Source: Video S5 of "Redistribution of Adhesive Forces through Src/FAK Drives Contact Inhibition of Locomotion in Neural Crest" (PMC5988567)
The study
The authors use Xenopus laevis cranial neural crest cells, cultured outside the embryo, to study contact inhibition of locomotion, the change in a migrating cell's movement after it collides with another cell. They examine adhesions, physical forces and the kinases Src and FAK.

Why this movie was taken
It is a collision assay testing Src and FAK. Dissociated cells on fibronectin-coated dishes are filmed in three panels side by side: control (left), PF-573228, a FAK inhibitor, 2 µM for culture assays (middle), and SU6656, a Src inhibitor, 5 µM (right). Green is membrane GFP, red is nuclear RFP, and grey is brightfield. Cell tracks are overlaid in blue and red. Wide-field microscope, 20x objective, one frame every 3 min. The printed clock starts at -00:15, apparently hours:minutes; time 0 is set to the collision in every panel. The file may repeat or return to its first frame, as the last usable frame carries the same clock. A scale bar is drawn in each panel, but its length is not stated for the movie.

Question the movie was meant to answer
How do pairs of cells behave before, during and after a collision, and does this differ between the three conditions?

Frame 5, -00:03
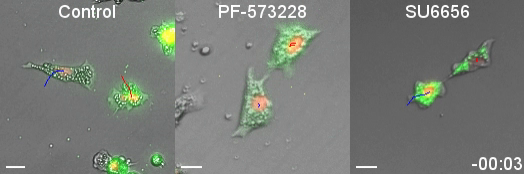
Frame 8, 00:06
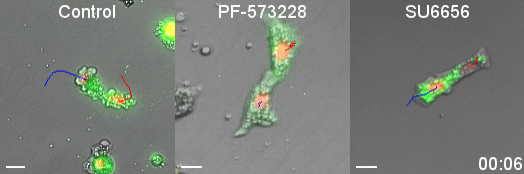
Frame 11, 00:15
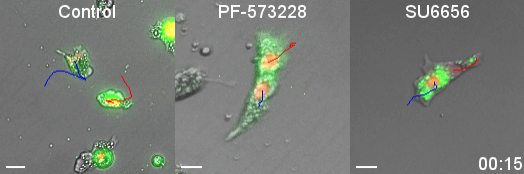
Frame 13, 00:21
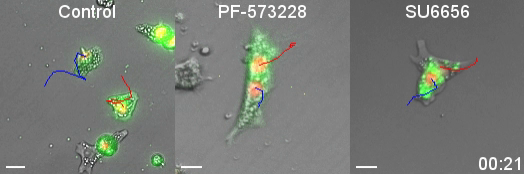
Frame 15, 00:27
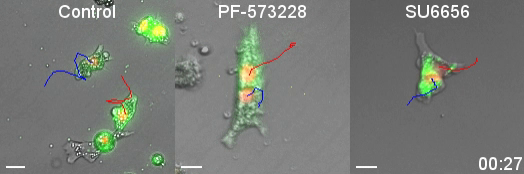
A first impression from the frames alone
Blebs appear first where each control cell later builds its new protrusions. The left cell blebs most at its nuclear end, away from the contact, at 00:03-00:06. The same end carries spiky protrusions by 00:12-00:15. The partner forms a smooth bulge on its far side at 00:18, and a flat lamella stands there by 00:21. The order in both cells is bleb, then protrusion, at the pole away from the collision. Contact inhibition is usually described as Rac-driven lamellae forming at the free edge. A pressure-driven bleb phase could come first and mark the new front, for example by locally loosening the cortex that actin later refills. This is inference from one pair, and the partner also blebs at its other end at 00:06.

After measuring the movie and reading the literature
Blebs do not reliably mark the new front
In the one pair of colliding control neural crest cells filmed here, both cells bubbled on several sides, and where a bubble appeared did not reliably foretell where the cell moved next.

The decisive tests cannot be made here: there is one control collision, no actin, myosin or Rac signal, and no other opened movie follows a whole control collision to a new lamella. What follows concerns 2 cells.

The first reader proposed that each cell blebs first where its new protrusion will form. The blebs are real. In the averaged repeats the left cell loses its long tail between -3 and 0 min, carries 3-4 round blebs at its nuclear end at +6 min and spikes there by +12 to +15 min. The partner has a smooth far-side bulge at +18 min and a flat edge there at +21 min. So 2 of 2 cells have one episode in the stated order.

Both cells also break the order. The left cell already has a pointed spike at 0 min, possibly a retraction remnant, and blebs on its lower flank and partner-facing side. The partner blebs over its top and contact side at +15 min with no lamella following, and makes a lower lamella at +21 to +24 min with no bleb seen first. From +30 to +45 min large blebs appear in turn at its right, top and left, ending opposite a flat lamella.

Among 33 hand-marked blebs, direction did not predict body displacement 3, 6 or 9 min later (mean cosine 0.00, 0.09, 0.10). Some numbers favour the reader: after +21 min blebs lean forward (0.28 to 0.40, uncorrected p 0.17 to 0.04), and during contact 4 of 11 blebs lie near the free pole (3.7 by chance), or 7 of 15 (5 by chance) if four doubtful marks are added. Blebs did not follow the rear either. The marks were unblinded, displacement is only a proxy for protrusion site, and the test had no positive control.

My preferred account, an inference, is contractile blebbing of cells that have lost adhesion and rounded. Tail loss coincides with first blebs in the one cell that had a tail. In one junction-ablated pair, both cells became lobed on several sides within minutes. A bystander shows a rounded tip then a protrusion, so the order is not special to this collision. The inhibitor pairs lack obvious blebs but are confounded by drug.

The paper plots protrusion area away from the contact, and word searches found no blebs; the images of Figs S1 and S5 were not opened. The nearest paper shows Rac1 rising opposite the contact. Blebbing is known in perturbed neural crest, and mixed blebs and lamellipodia in embryonic cells. What remains new is small: blebbing in one wild-type pair.

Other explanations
1. Blebs mark and prepare the new front (first reader), about 10%. For: left f8 to f10-11; partner f12 to f13; forward lean after f13; slight free-pole excess if doubtful marks count. Against: spike already at f6, blebs without a following lamella, a lamella without a prior bleb, near-zero overall angular correlation. Cortical loosening: untested.
2. Blebs and lamellae as interchangeable protrusions of weakly attached cells, some blebs being stabilised locally, about 20%. For: one bystander cell shows a rounded tip at f8 and an extended protrusion at f9-10. Against: the same counterexamples; that bystander is itself touching a round cell.
3. Poor cell health or phototoxicity, about 5%. For: rounded, very bright cells nearby. Against: both cells respread by f23-26. Not separately tested.
4. Image artefact: unlikely; blebs are seen in brightfield in averaged repeats.

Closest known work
Nearest opened: PMC4552721 (Scarpa 2015; passages). Same cells and assay; active Rac1 rises opposite the contact while cells are joined, and protrusion repolarisation precedes junction loss. Its bleb search returned nothing. Left as new: only that wild-type colliding cells bleb in one pair, with order unproven.
PMC3989058 (review; passages): embryonic migrating cells form blebs and lamellipodia together, and cells switch quickly with adhesion. Covers the general idea, not collisions.
PMC3877381 (passages): blebbing in cadherin-11-depleted Xenopus neural crest; a knockdown phenotype.
PMC12083869 (passages): Ptk7-depleted neural crest bleb in place of forming lamellipodia; a knockdown phenotype.
PMC5988567: source, opened. PMC5532237, PMC4632591: abstracts only, bleb siting and retraction in other systems.

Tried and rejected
Automatic bleb detection picked up track-overlay residue and missed visible blebs, so marking was by hand; some of its early hits were nonetheless at the left cell's free pole. Automatic masks gave only approximate centres; contact-frame centres were set by hand. Bleb angle against preceding displacement, a test of rear blebbing, was also null (mean cosine 0.10 for 3 min, -0.01 for 6 min before), so the blebs are not simply at the rear either. Tests needed but not run: blind marking, bleb position against actual lamella position, more control collisions, any molecular readout.

